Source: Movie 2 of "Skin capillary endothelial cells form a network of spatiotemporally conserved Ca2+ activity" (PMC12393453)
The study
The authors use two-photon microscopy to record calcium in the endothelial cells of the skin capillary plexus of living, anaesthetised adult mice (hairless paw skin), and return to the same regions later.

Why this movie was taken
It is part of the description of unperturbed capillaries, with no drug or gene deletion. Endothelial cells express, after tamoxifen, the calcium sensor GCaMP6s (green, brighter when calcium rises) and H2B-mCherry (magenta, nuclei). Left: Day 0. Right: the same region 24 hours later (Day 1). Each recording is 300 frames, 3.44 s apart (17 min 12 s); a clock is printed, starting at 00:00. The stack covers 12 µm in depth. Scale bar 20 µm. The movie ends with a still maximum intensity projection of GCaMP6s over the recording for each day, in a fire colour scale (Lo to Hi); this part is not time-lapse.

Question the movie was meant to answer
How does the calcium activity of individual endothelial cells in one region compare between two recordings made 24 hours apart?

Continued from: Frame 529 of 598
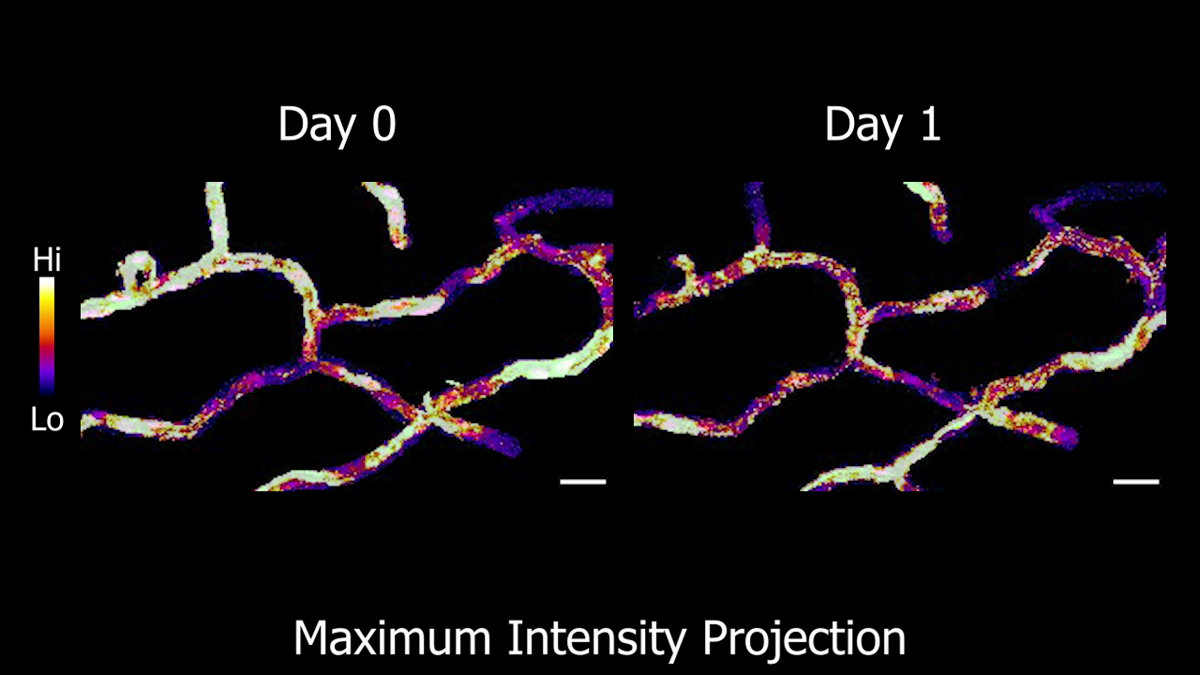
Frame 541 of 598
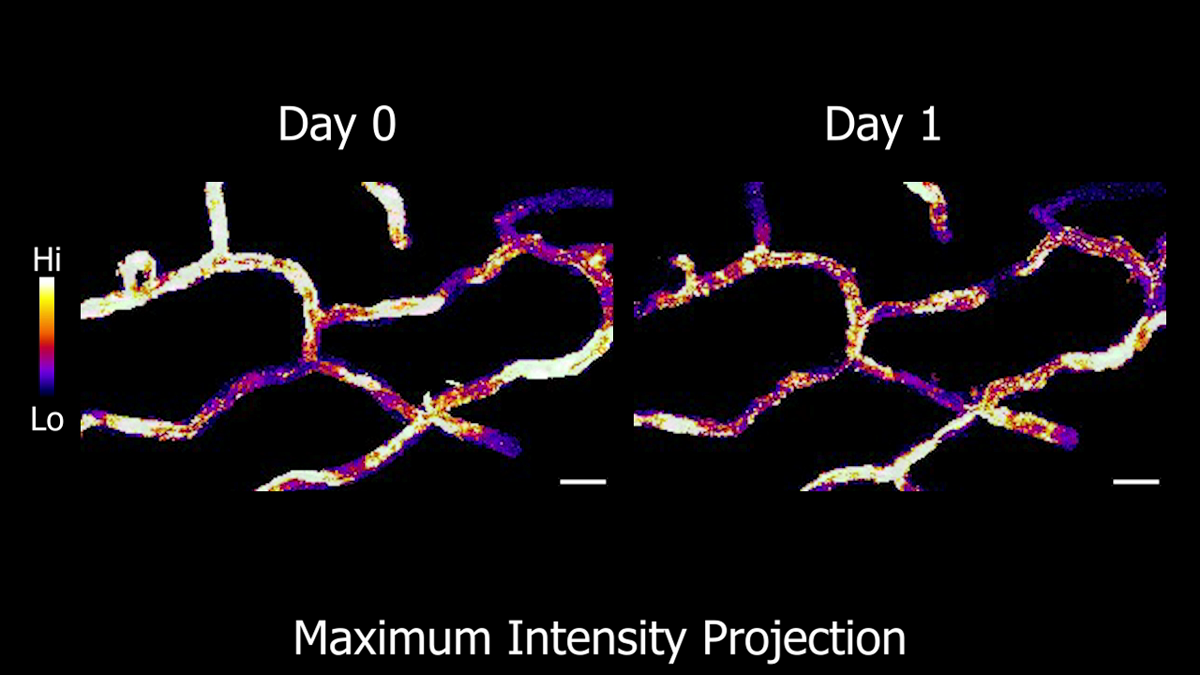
The endothelial cells show no new activity; each site keeps its peak calcium as the still projection settles.

The short link between the left-hand junctions deserves a separate comparison. On Day 0 its GCaMP6s peaks are mostly intermediate, although the adjoining bend reaches the top of the scale. On Day 1 the link peaks high while the upper bend is patchier. The upper-bend nucleus is dimmer on Day 1, so that cell was probably sampled less, but the link's peak went up although its resting signal went down. Depth alone would not produce that rise. It fits the link's more frequent pulsing on Day 1, probably from stronger IP3-driven release or calcium entry in that cell, though chance firing within a 17-minute sample could contribute.

The curved segment peaks high on both days, but on Day 1 a lower patch separates two high stretches, which fits more than one active cell. Where the scale is saturated, equal peaks need not mean equal calcium.

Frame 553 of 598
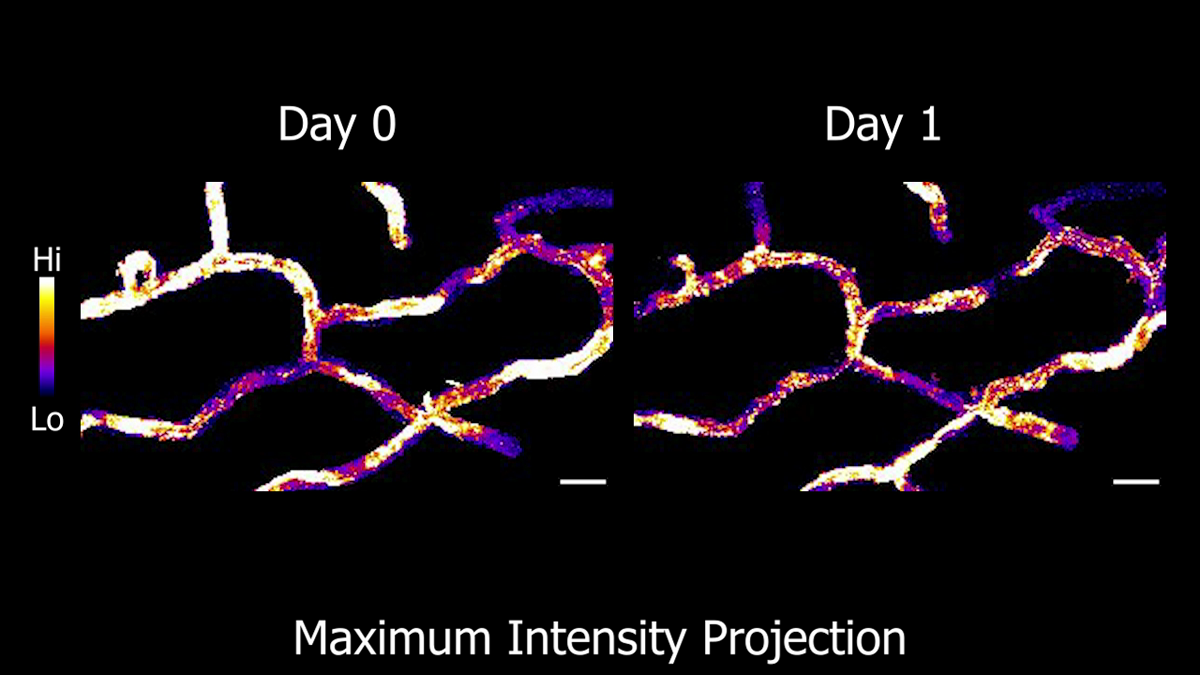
The endothelial cells show no new activity: this is the same still projection, and each site's peak GCaMP6s signal is unchanged.

The branch from the crossing to the lower junction adds a caution. On Day 1 it peaks high along nearly all its length but looks thinner than on Day 0, and a short side stump is clearer at its lower junction. The capillary may have narrowed as flow or tension changed. Equally, a slightly different depth or orientation could have exposed another part of its wall, so the extra Day 1 activity there may partly come from cells sampled better that day.

The connecting branch is safer evidence for persistence, because its high stretch lies between lower neighbours on both days. That probably reflects lasting differences in calcium signalling between cells, although stable differences in sensor expression would look the same in a peak map.

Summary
Capillary endothelial cells raise and clear calcium largely individually, probably by ER release or calcium entry followed by pumping. Nearly nine in ten visible nuclei show a rise at some time, but no more than about a quarter do so at once, and no wave crosses the network. Most sites fire irregularly. On Day 0, two adjoining lower-left cells alternate: the outer near 01:26, 03:33, 05:44, 09:58 and 12:54, the inner near 00:51, 02:17, 04:21, 10:08 and 15:52. The bend gives brief transients, while the small loop often holds plateaus of about a minute (02:41–03:29, 10:10–10:40). The isolated upper vessel is active on both days: irregular on Day 0, but on Day 1 its far end floods for about a minute or more roughly every three minutes. Neighbours sometimes fire in order, as in the Day 0 isolated vessel (09:13–09:31), the Day 0 connecting branch (13:42) and the Day 1 link and bend (02:38–02:55). The curved segment holds a bright stretch throughout both recordings; on Day 0 it brightens and gains a neighbour at 16:41, while on Day 1 its end nearer the crossing fades by about a third. After 17:05, the movie shows only the peak each site reached.

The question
Largely answered for space, not for timing. Among 31 nuclei that could be paired across days, the fraction of time with raised calcium is correlated (rank correlation about 0.7): cells active on Day 0 tend to be active on Day 1, and quiet cells, such as those in the vessel at upper right, stay quiet. The curved segment, crossing, outer lower-left cell, isolated vessel and one connecting-branch stretch match best (frames 1, 115, 349, 553). Individual event times do not repeat, and some cells change, such as the link, which pulses more on Day 1. The side branch, loop and bend look weaker on Day 1, but H2B-mCherry nuclei and resting signal there are also missing or dim, whereas a nucleus appears at the blunt-branch tip. Altered depth or tilt probably explains much of these differences. Unequal sensor expression could inflate the match, since brighter cells cross a threshold more easily; the pairing of nuclei is also approximate.

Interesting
1. The curved segment stays bright on both days (frames 1, 115, 349), yet it drifts in opposite directions and transients ride on it. It could contain cells with sustained calcium entry, perhaps set by local flow. I am confident the signal persists, less so that calcium is raised. Test with a ratiometric sensor, flow measurement and entry-channel block.

2. The Day 1 isolated vessel begins a plateau every 2 min 42 s to 3 min 12 s from 02:00 to 16:41, while other cells fire irregularly and briefly. Slow refilling of ER stores or a periodic change in flow could pace it. Confidence in the rhythm is high for Day 1, low as a lasting trait, since Day 0 lacks it. Test with longer repeated recordings, flow measurement and store-release or entry blockers.

3. Neighbouring nuclei rise together or within about 10 s more often than time-shifted traces predict on both days, and distant ones do not, so coupling looks local and weak. IP3 or calcium crossing gap junctions is probable, and waves between neighbours occur in arterial endothelium (PMC4836367); shared local stimuli or optical overlap could also contribute. Confidence is moderate. Test with membrane labelling, single-cell calcium uncaging and endothelial connexin deletion.

